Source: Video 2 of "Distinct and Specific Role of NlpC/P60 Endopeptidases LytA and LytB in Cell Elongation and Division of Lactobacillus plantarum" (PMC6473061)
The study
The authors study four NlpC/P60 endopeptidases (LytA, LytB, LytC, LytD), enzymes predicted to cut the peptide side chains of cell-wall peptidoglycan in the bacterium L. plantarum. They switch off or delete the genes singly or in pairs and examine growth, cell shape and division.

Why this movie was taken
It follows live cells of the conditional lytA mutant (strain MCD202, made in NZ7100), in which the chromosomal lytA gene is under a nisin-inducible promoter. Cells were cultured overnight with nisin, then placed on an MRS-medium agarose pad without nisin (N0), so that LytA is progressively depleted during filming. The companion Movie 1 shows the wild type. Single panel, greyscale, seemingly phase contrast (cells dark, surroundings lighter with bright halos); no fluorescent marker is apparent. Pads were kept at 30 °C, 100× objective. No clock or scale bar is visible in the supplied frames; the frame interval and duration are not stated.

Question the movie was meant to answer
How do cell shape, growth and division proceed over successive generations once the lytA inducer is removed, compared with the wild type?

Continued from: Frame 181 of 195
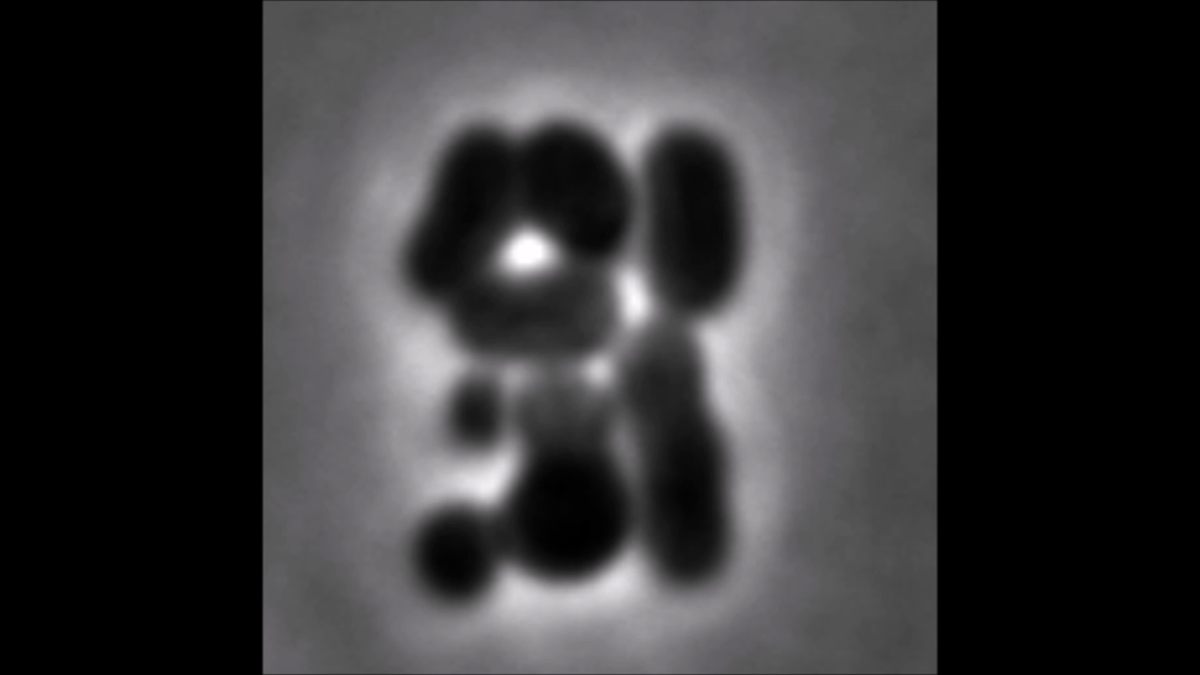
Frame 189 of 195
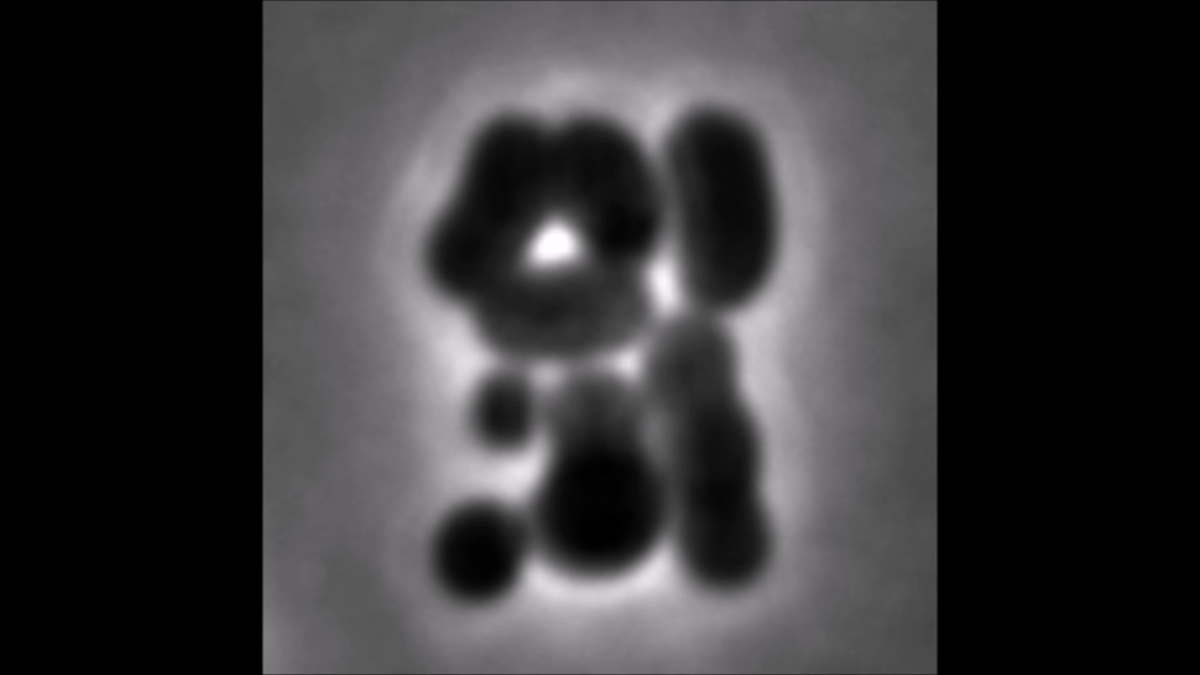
The inner daughter's outer half is beginning to lose its smooth rod outline. A new dip on its outer flank sets off a rounded end about one cell width across, much as the outer daughter looked before forming its end compartment. It may be another off-centre division site, or uneven wall expansion as LytA falls; no seam is visible. Its short sister lengthens by nearly a tenth and starts to curve.

The outer daughter's swollen body becomes pear-shaped and slightly wider, while the waist below its paler end softens. That weakens my division-site suggestion there and favours turgor stretching a wall with poor width control, though tilt persists. Its end compartment is rounder and its neck has turned paler, so septal hydrolysis is probably slow rather than absent.

In the divided longer upper cell, the dark arm's rounded end protrudes further and a dent sharpens on its flank, while the paler arm lengthens and bows. The ring of cells stays closed. Growth and turgor persist without lysis, even as shape fails.

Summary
Growth of a rod depends on hydrolases opening old wall bonds while synthases add new ones, along the sidewall and at septa. Two sister rods, probably carrying LytA made under nisin, start short and regular (frame 1), then elongate and bend as their junction gives way (16–31). The lower sister divides near its middle around a persistent hinge (39–61), and its daughters fold steadily until nearly parallel (46–91). The upper sister pinches off a small sphere near its inner pole (91–99), then divides centrally (106–121). Later, rod form and placement falter: one lower daughter bends like a boot (136), pinches off a rounded end (144–159) and swells into a pear about a quarter wider than it was as a rod (174–189), while the other divides near mid-cell (151–174). One upper half folds and probably divides (181). Elongation continues throughout and no lysis appears, so the main failure is in organising growth and division rather than in growth itself.

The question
Largely answered, for one small family of cells. After inducer removal, cells keep elongating and dividing, but projected cell area grows only about threefold, roughly 1.5 doublings, over two to three rounds of division. They become progressively bent, uneven and locally swollen (136, 151, 189). Some septa fall near mid-cell (46, 114, 174), while others isolate small end compartments (91–99, 151–189). In the wild-type movie, cells stay straight and even in width, and all three divisions fall near mid-cell with no small compartments. Slow parting and sister poles sliding past each other occur there too, so those are not depletion defects; bending, swelling and misplaced constrictions are. Loss of rod shape and frequently misplaced septa were also reported for a lytA mutant (PMC3533731). The late onset fits dilution, but growth alone would leave about a third of a stable enzyme; LytA's level is not measured. Pad contact and tilt explain some bending and pale regions. There is no nisin-fed mutant control, and without stated timing growth rates cannot be compared.

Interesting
The off-centre compartments form beside recent poles: the upper cell's first sphere (91), the outer daughter's end compartment (151) and perhaps the inner daughter's rounded end (189), although that last cell has since gained a newer pole at its other end. Division machinery might linger or reassemble at recent septa. Low confidence, from only two or three cases. Track pole age with fluorescent FtsZ and a wall label in many lineages.

The two compartments differ. The first sphere never grows and looks about a fifth narrower by the end, partly from focus, whereas the second widens by at least 15% between 151 and 189. One may lack a chromosome while the other has one or stayed connected, although cells of a lytA mutant all retained DNA in that earlier study. Moderate confidence in the difference in growth, low in its cause. Test with DNA and membrane dyes.

Sisters fold around one edge of their septum (39–91, and again at 114), sometimes closing rings of cells. Septal hydrolysis may begin on one side. The companion ΔlytB mutant also kinks at its junctions, so hinging is not specific to LytA loss. Moderate confidence in the hinging, low in LytA's role. Pulse-label wall and image uncrowded wild-type, depleted and nisin-restored cells.

